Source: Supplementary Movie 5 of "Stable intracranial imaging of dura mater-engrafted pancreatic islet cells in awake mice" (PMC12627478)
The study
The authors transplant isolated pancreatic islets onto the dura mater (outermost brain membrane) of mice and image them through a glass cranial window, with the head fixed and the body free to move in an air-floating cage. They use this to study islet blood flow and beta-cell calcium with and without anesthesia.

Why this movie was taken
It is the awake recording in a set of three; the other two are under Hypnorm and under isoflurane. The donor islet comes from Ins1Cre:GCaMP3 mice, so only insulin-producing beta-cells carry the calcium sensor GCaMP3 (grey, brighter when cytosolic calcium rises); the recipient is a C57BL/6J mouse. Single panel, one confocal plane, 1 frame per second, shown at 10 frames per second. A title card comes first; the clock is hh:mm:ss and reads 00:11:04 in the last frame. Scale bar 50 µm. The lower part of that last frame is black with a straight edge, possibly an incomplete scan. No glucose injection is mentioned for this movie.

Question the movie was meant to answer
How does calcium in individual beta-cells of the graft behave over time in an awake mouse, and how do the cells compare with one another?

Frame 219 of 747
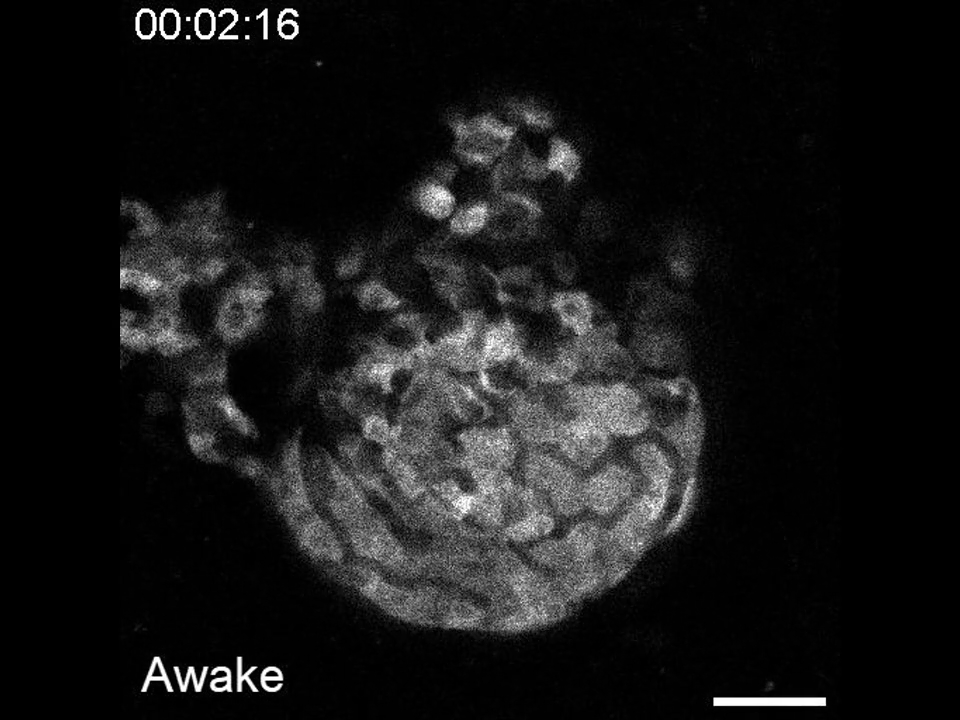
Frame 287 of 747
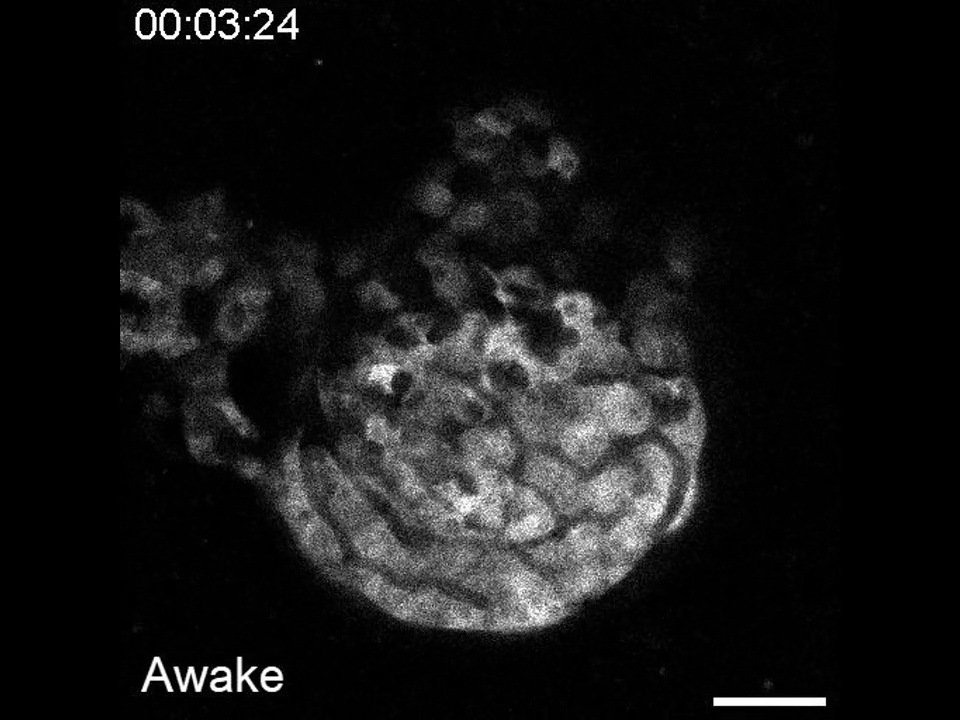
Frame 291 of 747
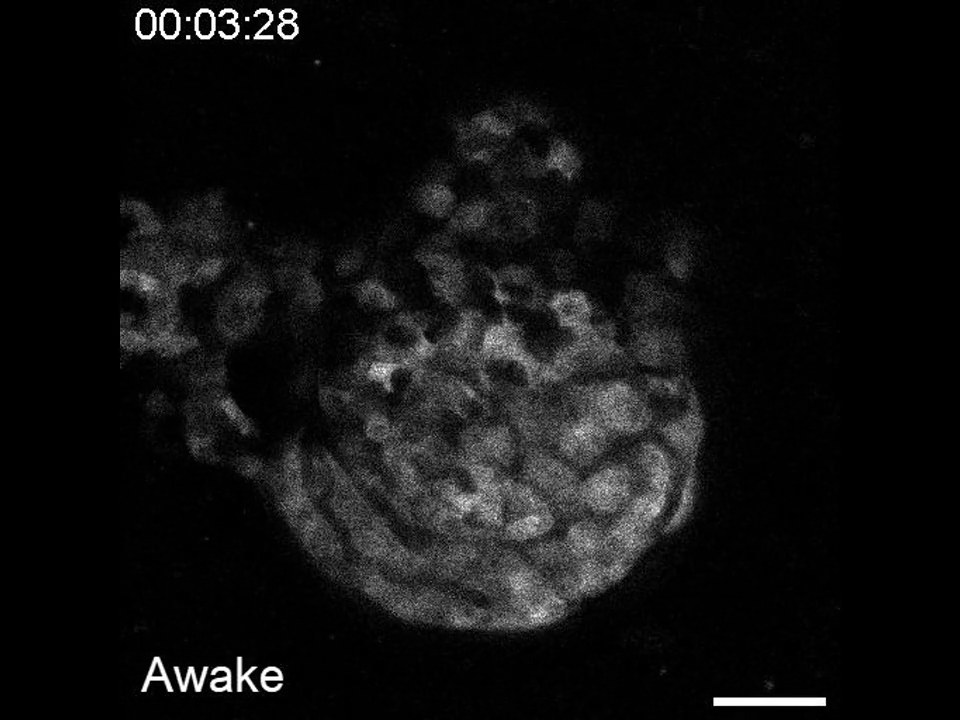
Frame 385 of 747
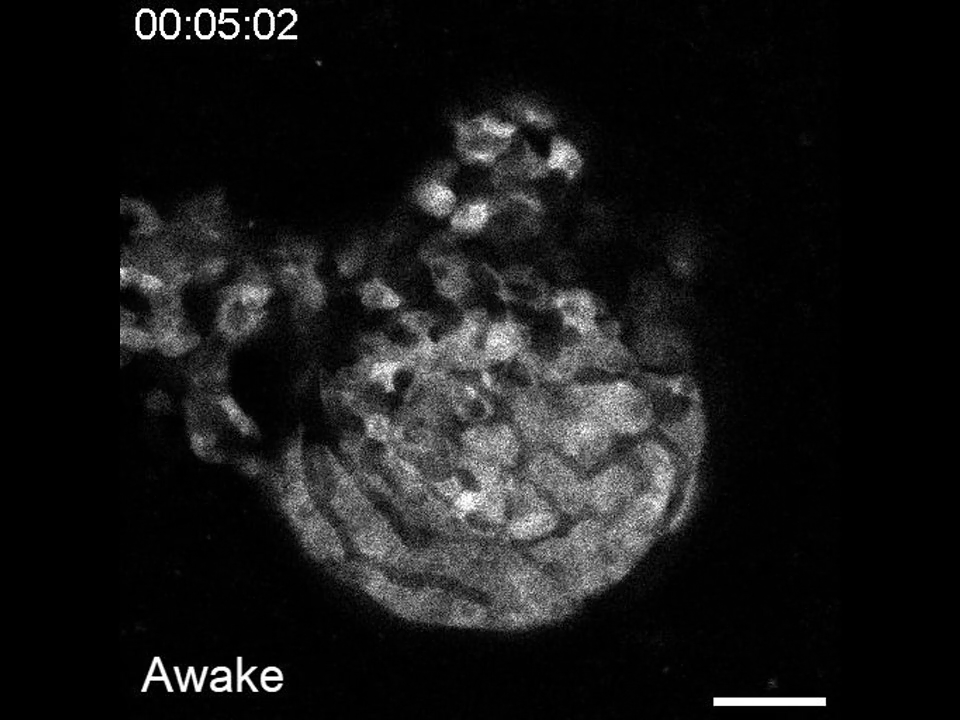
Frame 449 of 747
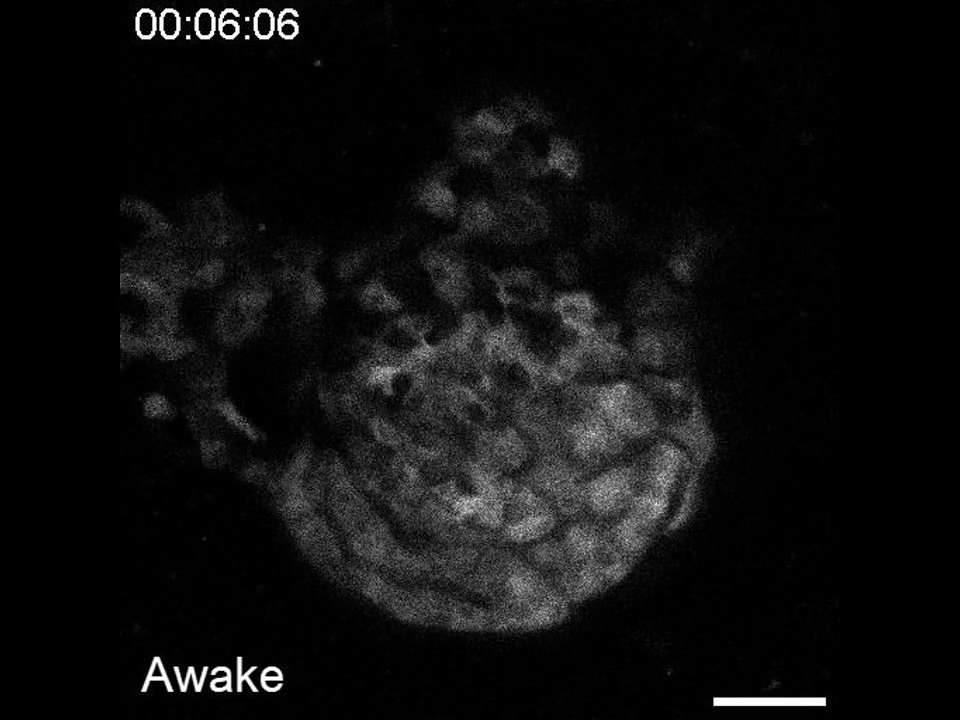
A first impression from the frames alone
A separate beta-cell cluster fires about half a minute before the main islet in every cycle, and the lead holds as the rhythm speeds up. The side cluster is bright while the main islet is silent (frames 192, 342-363, 491-512, 633-640) and is dimming or dim when the islet is on its plateau (256, 427, 576, 704). The notes put its lead at about 31-36 s in four cycles, while the interval between its rises shortened from about 160 to about 144 s together with the islet's. Two independent oscillators should drift apart, and one shared blood signal would be expected to align them. A fixed, large lag instead suggests weak coupling, or a common drive read at different thresholds. A lead does not prove pacing.

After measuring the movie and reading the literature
Side cluster fires before main islet when awake
In one grafted islet in an awake mouse, a small side group of insulin cells brightened about 35 seconds before the main islet in four of four complete cycles, but the lead shrank to a few seconds under isoflurane and was lost under Hypnorm, so it is not a fixed property of the graft; the cause was not tested.

What is seen, in one graft: awake, a side cluster of beta cells rises before the main islet in 4 of 4 complete cycles, by 34-41 s at 10% of the rise. Nine of ten side spots lead by more than 15 s in all four cycles; 0 of 47 main-islet spots do. Motion is at most 3 pixels and background is flat. The first reader's order is correct.

What is not shown comes before any mechanism. No perturbation, hour-long awake record or contact stain exists for this graft. Four cycles cannot prove locking: independent oscillators of equal mean period would keep such a narrow lag in about 5% of simulations. 'Every cycle' is too strong, because in the truncated first cycle the side cluster is active during the islet plateau, and two later plateaus carry extra side bursts in 9 and 7 of 10 spots. The rhythm 'speeding up together' is loose: the islet's last interval lengthens while the side's shortens.

Two further recordings of the graft test the fixed lag, and it fails in both. Under Hypnorm the side is first in 1 of 4 islet rises, later in 2, and has no slow pulse at 1; slow-phase locking is no better than half of surrogates. Under isoflurane the side is first in 6 of 6 rises, but by only 2-10 s. The last result cuts both ways: the lag is not fixed, yet an early bias persists, which also suits a shared drive read at different thresholds.

A link is suggested by brief Hypnorm events: side and main coincide at r = 0.32-0.37 (P at most 0.002, three windows), with the side about 2 s later. That speaks against pacing by the side, as does the absence of a wave from its edge. It cannot separate direct coupling from shared input.

I favour weakly interacting, semi-independent groups (about 55%), with shared drive next (about 25%). Whether anesthetic, glucose, plane or day changed the lag is untested; isoflurane was filmed a week later.

The paper does not report it in the passages read; Fig. 4f crops the side cluster and outlines none of its cells awake, and Figs 1, 2 and 6 do not plot it. The nearest opened paper, PMC8289414, already shows regional asynchrony and 16 s lags in vivo. What is left as new is the change of lag between three recordings of one unmutated graft: an ordinary kind, modestly interesting.

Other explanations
1. Shared nerve, blood or metabolic drive read at different thresholds, about 25%. For: side first in 4 of 4 awake and 6 of 6 isoflurane rises; coincident brief events; faint 2 s transients near 84-86 and 268 s in several groups; nerve fibres in other grafts. Against: Hypnorm order 1 of 4; two extra side bursts without an islet rise. Untested.
2. Independent oscillators with similar periods, about 15%. For: P about 0.05 awake, Hypnorm slow rhythm unlocked. Against: 6 of 6 close isoflurane rises, brief-event coincidence.
3. Side cluster paces the islet, about 4%. For: side first in 10 of 10 complete awake and isoflurane rises. Against: under Hypnorm it is first in 1 of 4 and lacks a slow pulse at one islet rise; brief side events come after, not before, the islet's; no wave from the side-facing edge. An unseen out-of-plane pacemaker cannot be excluded.
4. Motion, focus, scaling or bleed as cause of the side lead, <1%.

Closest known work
NEAREST, PMC8289414 (opened, passages): in the living pancreas, Robo-deficient islets have areas synchronous inside but not with distant areas; control islets have a 16.1 ± 3.5 s phase lag. Same: regional lag or asynchrony in vivo. Left as new: a side group in one unmutated graft, with about 35 s lead awake (4 of 4), 2-10 s in isoflurane (6 of 6), and no fixed order in Hypnorm (1 of 4).
PMC11820133 (opened, passages): peripheral early cells depolarize and repolarize first; wave axis changes with time. Differs: isolated whole islet in 3D.
PMC6364940 (opened, passages): separate islets run out of phase and are aligned by common muscarinic pulses. Differs: in vitro, imposed drive.
PMC9240067 (abstract only): alpha cells follow beta cells by about 20 s.
PMC11996457 (abstract only): leaders stable in vivo for a week.
Ten searches found no closer case; absence from an open-access search is weak evidence of novelty.

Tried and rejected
Side-to-islet wave: wrong sign 4 of 4 cycles. Motion or scaling: rejected. Constant lag across recordings: rejected, 0 of 2. A third extra side burst near 606 s, claimed in my first draft: dropped, 0 of 10 spots. 'Isoflurane near zero lag' in my first draft: corrected to a small side lead in 6 of 6. Top-group coupling to side under Hypnorm: not established (P = 0.053). Shift surrogates of the slow awake rhythm: uninformative with four periodic cycles. Cross-correlation lead of -116 s for top: edge value, not used. The 84-86 and 268 s transients: cause unresolved.

